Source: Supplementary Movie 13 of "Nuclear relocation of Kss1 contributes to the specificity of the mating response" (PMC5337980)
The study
The author uses live budding yeast (Saccharomyces cerevisiae, W303 background) to study where in the cell the MAP kinase Kss1 is found, and how mating pheromone signalling and Kss1's binding partners affect this. Kss1 acts in the mating and filamentous growth pathways.

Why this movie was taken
It shows cells whose Kss1 carries the D249G point mutation in the MAPK insertion site, reported earlier to abolish binding to the transcription factor Ste12. Pheromone (α-factor, final 1 µM) is added at time 0. Three panels show the same field: left, brightfield (grey); middle, histone Hta2-CFP, marking nuclei (cyan); right, Kss1-D249G tagged with the YFP variant mCitrine (yellow, fixed display range 100-400). Widefield epifluorescence, 40x oil objective, 30 °C. The printed clock runs from -3 to +14 min over 18 frames, so about 1 min apart. No scale bar is visible in the frames supplied. The supplement lists the same strain number for this movie and the next (a dig1∆ version).

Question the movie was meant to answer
How is the mutant Kss1 distributed between nucleus and cytoplasm before and after pheromone, and does that distribution change?

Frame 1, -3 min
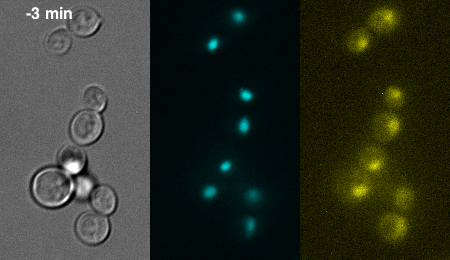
These haploid yeast carry a mating pathway in which α-factor binds the receptor Ste2, freed Gβγ recruits the scaffold Ste5, and the kinases Ste11 and Ste7 activate the MAP kinases Fus3 and Kss1. Known work shows that Kss1 acts largely in the nucleus: unphosphorylated, it binds the transcription factor Ste12 and, with Dig1 and Dig2, holds it in check; once activated, it helps relieve that repression. Ste12 could therefore also anchor Kss1 in the nucleus. The D249G mutation, reported to abolish Ste12 binding, tests that idea, and α-factor will then test whether signalling shifts whatever distribution remains.

Three minutes before pheromone, the mutant kinase is still enriched in nuclei. In most cells Kss1-D249G is brightest where Hta2 marks chromatin, above a dimmer pool filling the cytoplasm. The contrast is clear in several cells of the cluster but weak in the lowest pair, whose nuclei also look blurred, so defocus may hide some enrichment. Direct Ste12 binding thus seems not to be essential for nuclear enrichment; Dig1 or other partners probably contribute, though residual Ste12 binding cannot be excluded here. The cells are round to oval, some touching in mother–bud-like pairs, with no mating projections, as expected before stimulation.

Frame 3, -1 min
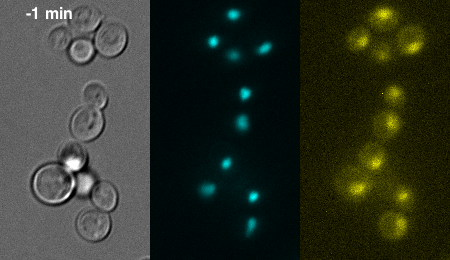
Kss1-D249G holds a steady nuclear enrichment over these last minutes before pheromone, with a dimmer cytoplasmic pool persisting in every cell. Because the two pools keep about the same balance, the simplest reading is a steady state in which import and nuclear retention offset export. Retention probably comes from partners other than direct Ste12 contact, although a fixed pattern cannot show how fast individual molecules exchange.

The lower pair now supports this. In its smaller cell, Hta2 sharpens into a compact nucleus and the kinase signal sharpens with it, so the weak contrast noted earlier was at least partly defocus rather than a cell lacking enrichment.

Two full-sized cells have joined the upper pair within about a minute, far too fast for budding, so they must have drifted in. The larger shows clear enrichment over its off-centre nucleus; the smaller is dimmer, with a blurred nucleus. No cell has formed a mating projection.

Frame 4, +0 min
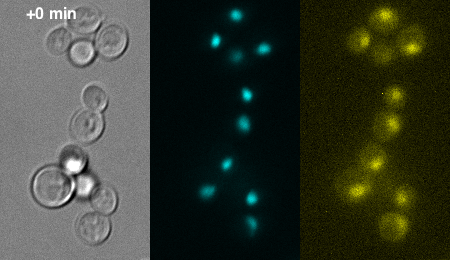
The cells have just met α-factor, and Kss1-D249G has not yet visibly redistributed: it remains concentrated over Hta2-marked chromatin, above the same dimmer cytoplasmic pool. This frame is therefore best treated as a baseline. In other work, receptor binding and MAP kinase phosphorylation begin within the first minutes, so signalling may only be starting. An unchanged location cannot show whether Kss1 has been phosphorylated, since the tag reports position rather than activity.

The dim cell in the upper cluster has a fainter, more diffuse kinase signal, but its Hta2 is blurred too, so defocus is likelier than nuclear export. The lowest cell's slightly softer enrichment has the same caveat.

Both cells of each touching pair have their own nucleus, so any that are mother and daughter have already divided their nuclei. Some are probably in or near G1, when yeast are known to respond most fully to pheromone. None has begun a projection.

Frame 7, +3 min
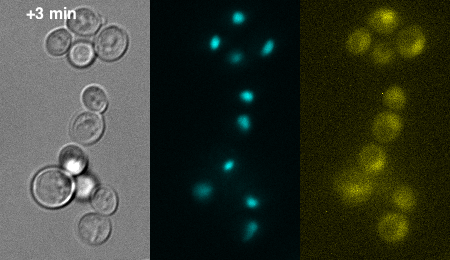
Kss1-D249G is leaving the nucleus within three minutes of pheromone. Across the cells, its nuclear-to-cytoplasmic ratio falls by roughly a tenth at +1 min and a quarter by +2. The small cells of the middle and lower pairs and the leftmost upper cell lead, and by +3 the kinase is nearly even in them. Hta2 stays compact there, so defocus cannot explain the loss. The middle pair dims by only about 5% in total while its nuclear signal falls by about a quarter to a third, which favours redistribution over destruction or bleaching.

The extent varies. The larger middle-pair cell and the top cell's right-hand neighbour weaken by about a third but keep a patch, and the top cell barely changes. The large lower cell loses kinase between +1 and +2 min while its Hta2 is equally sharp, so part of its fading is real.

This speed fits signalling acting on existing protein; in other work the mating MAP kinases become active a few minutes after pheromone [PMC5916086]. Probably, Ste7-dependent phosphorylation or a change in Dig1 or another partner weakens retention; faster export or cytoplasmic capture could contribute. A tiny round bump has appeared on the top cell, possibly a young bud.

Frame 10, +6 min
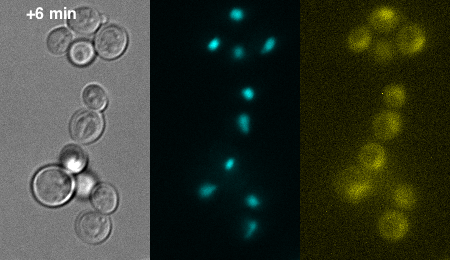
Kss1-D249G redistribution has largely settled into a new balance in the cells that responded. The smaller middle-pair cell, both cells of the lower pair and the leftmost upper cell hold a nearly even distribution from +3 to +6 min; the larger middle-pair cell keeps a weak patch. The cell just below the middle pair, already losing nuclear kinase by +2, softens further. Continued signalling, or slow recovery of a retaining partner, probably prevents re-accumulation.

The top cell changes least. The bump on its edge has enlarged steadily since about +1 min and joins it by a narrow neck, so it is very probably a growing bud. Its mother has then passed Start, and in other work cells that enter S phase become refractory, with Cln2-CDK phosphorylation blocking membrane recruitment of Ste5 [PMC4521377].

Two other cells responded only partly. The top cell's right-hand neighbour has dropped to about two-thirds of its starting nuclear signal, with Hta2 still well defined. In the large lower cell, Hta2 is again as sharp at +6 as at 0 min, yet the nuclear kinase remains about 30% lower: defocus exaggerated its fading around +4 to +5, but some loss is real. No mating projections have formed.

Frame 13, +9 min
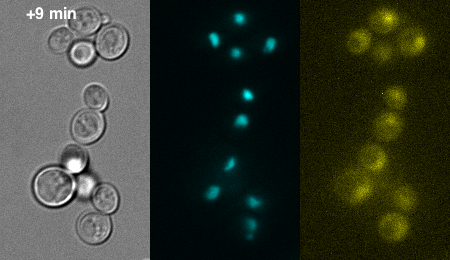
Cells that lost nuclear Kss1-D249G mostly hold the new balance from +6 to +9 min. The lowest cell, the smaller lower-pair cell and the leftmost upper cell stay nearly even. The weak patch in the larger middle-pair cell looks slightly clearer, but its Hta2 becomes more compact at the same time, so this is better read as residual enrichment coming into focus than as re-import. A lasting shift suggests that pheromone keeps retention weak or export favoured, although location alone cannot report kinase activity.

The top cell keeps a strong patch. Its bud is larger and rounder, and carries faint kinase signal as expected for cytoplasm, strengthening the case that this cell passed Start and is signalling weakly. The large lower cell holds a reduced but distinct patch at steady Hta2 sharpness.

The top cell's right-hand neighbour brightens slightly over its nucleus after its low point at +5 to +6 min, while its Hta2 does not sharpen. This may be the start of a return, but the change is still small. It has no visible bud, so its behaviour needs another explanation or an unseen cell-cycle difference. No mating projections have formed.

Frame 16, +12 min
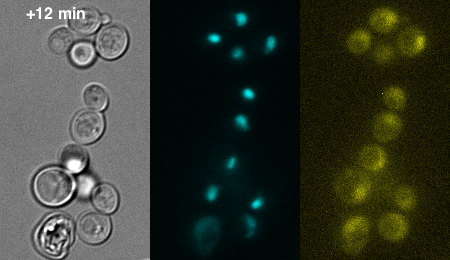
Pheromone-treated cells hold the redistributed state through +12 min, and Kss1-D249G shows no general return to nuclei. The smaller cell of the lower pair gives the cleanest evidence: its Hta2 is as compact as at 0 min, yet the kinase is still nearly even there, so lasting loss of retention is likelier than defocus. The faint patch in the larger middle-pair cell has not strengthened, which argues against re-import.

The top cell's right-hand neighbour is the exception. Its nuclear kinase has climbed from about two-thirds of the starting level at +6 to about 85%, with no sharpening of Hta2, so re-accumulation is likely. In other work, cells in the wrong cell-cycle stage activate the mating MAP kinases only transiently [PMC4521377], which could explain such a return.

The large lower cell and the cell below the middle pair keep reduced patches. The top cell's patch is somewhat weaker at +11 and +12, but its bud keeps growing and enrichment remains.

A new cell drifted in, out of focus at +11 and settled by +12. Its coarse interior and diffuse signal in both fluorescence channels, without a compact nucleus, suggest a dead, autofluorescent cell, so I exclude it. No mating projections have formed.

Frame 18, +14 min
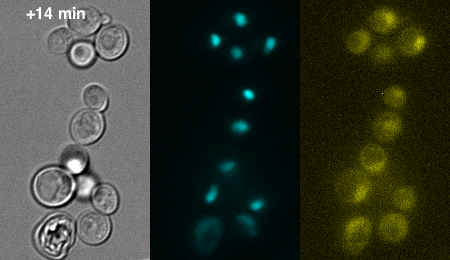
The pheromone-treated cells end the movie in a mixed state: Kss1-D249G has lost much of its nuclear enrichment in many cells without a general return. The smaller middle-pair cell and the smaller lower-pair cell remain nearly even although Hta2 marks compact nuclei. A weak patch persists over the larger middle-pair nucleus, and the leftmost upper cell's patch brightens at +13 min but softens again, so neither shows lasting re-import.

The top cell, with its growing bud, still concentrates the kinase over chromatin, though about a fifth less than at 0 min. Its right-hand neighbour stays re-accumulated, close to its starting enrichment, which points to transient rather than absent release. The large lower cell holds a reduced patch although its Hta2 is now sharper than at the start, so partial loss there is real. The cell below the middle pair fades slightly further, but its Hta2 blurs at +14.

Together, the movie suggests that something besides direct Ste12 binding retains Kss1 and is weakened by pheromone; Dig1 is a plausible candidate, testable in the dig1∆ version. No projections have formed, so relocalization precedes any visible mating morphogenesis.

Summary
Yeast sense α-factor through Ste2, and the Ste5-Ste11-Ste7 cascade activates Fus3 and Kss1. Nuclear enrichment of Kss1 reflects a balance between import, retention by partners and export. Before pheromone (-3 to -1 min) and at 0 min, Kss1-D249G is concentrated over Hta2-marked chromatin, nearly threefold above nearby cytoplasm in the typical cell. The ratio falls by about a tenth at +1 min and by a quarter to a third between +2 and +5 min. The small cells of the middle and lower pairs respond first and stay nearly even to +14 min while their nuclei remain compact, so defocus cannot explain the loss. This speed favours relocation of existing protein over new gene expression. Other cells differ: the budding top cell keeps most of its nuclear kinase, its right-hand neighbour loses about a third and then largely recovers, and the large lower cell keeps a reduced patch. The dead-looking cell that drifts in at +11 min is excluded. No mating projection forms, as expected so early.

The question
The mutant kinase is enriched in nuclei before pheromone and also present in the cytoplasm. After pheromone, enrichment falls in most cells, mainly between 0 and +3 min, and stays low in many through +14 min. The kinase becomes nearly even rather than excluded. The paper's other movies supply controls. Wild-type Kss1 starts higher, almost fourfold, and falls by a similar fraction on the same schedule; Kss1 in ste11∆ shows no fall, so the loss needs the signalling cascade and is not simply bleaching. In dig1∆, Kss1-D249G starts lower, about twofold, and hardly changes, which supports Dig1 as a main pheromone-sensitive anchor. Direct Ste12 binding therefore seems dispensable for much of the enrichment, if D249G truly abolishes it. However, wild-type Kss1 in ste12∆ also starts low and falls only slightly, so Ste12 may help indirectly, perhaps through Dig1, or D249G may retain some binding. Each control movie holds few cells, and the D249G dig1∆ genotype needs checking because both movies list one strain number.

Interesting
First, the top cell keeps nuclear Kss1 while a round bud, barely detectable at 0 min and clear by +2, enlarges through +14 min. In other work, cells committed to division become refractory to pheromone, through Cln2-CDK phosphorylation of Ste5 [PMC4521377]. Confidence is high that it is budding but low that this explains retention, from one cell; a Whi5 marker or G1 synchronization could test it.

Second, the top cell's right-hand neighbour drops to about two-thirds of its nuclear signal at +5 to +6 min and regains more than half of the loss by +12 to +14 min. Hta2 does not sharpen, so focus is an unlikely cause. Transient activation that cannot be sustained at the wrong cell-cycle stage [PMC4521377] or adaptation through Msg5 or Sst2 would fit. Confidence is moderate in the recovery, low in its cause; cell-cycle markers and msg5∆ and sst2∆ cells would help.

Third, responding nuclei end nearly level with cytoplasm rather than visibly depleted. Released kinase may simply equilibrate, without dominant export or cytoplasmic capture. Confidence is moderate, since widefield light from above and below the nucleus could hide depletion; confocal imaging and photobleaching could test it.

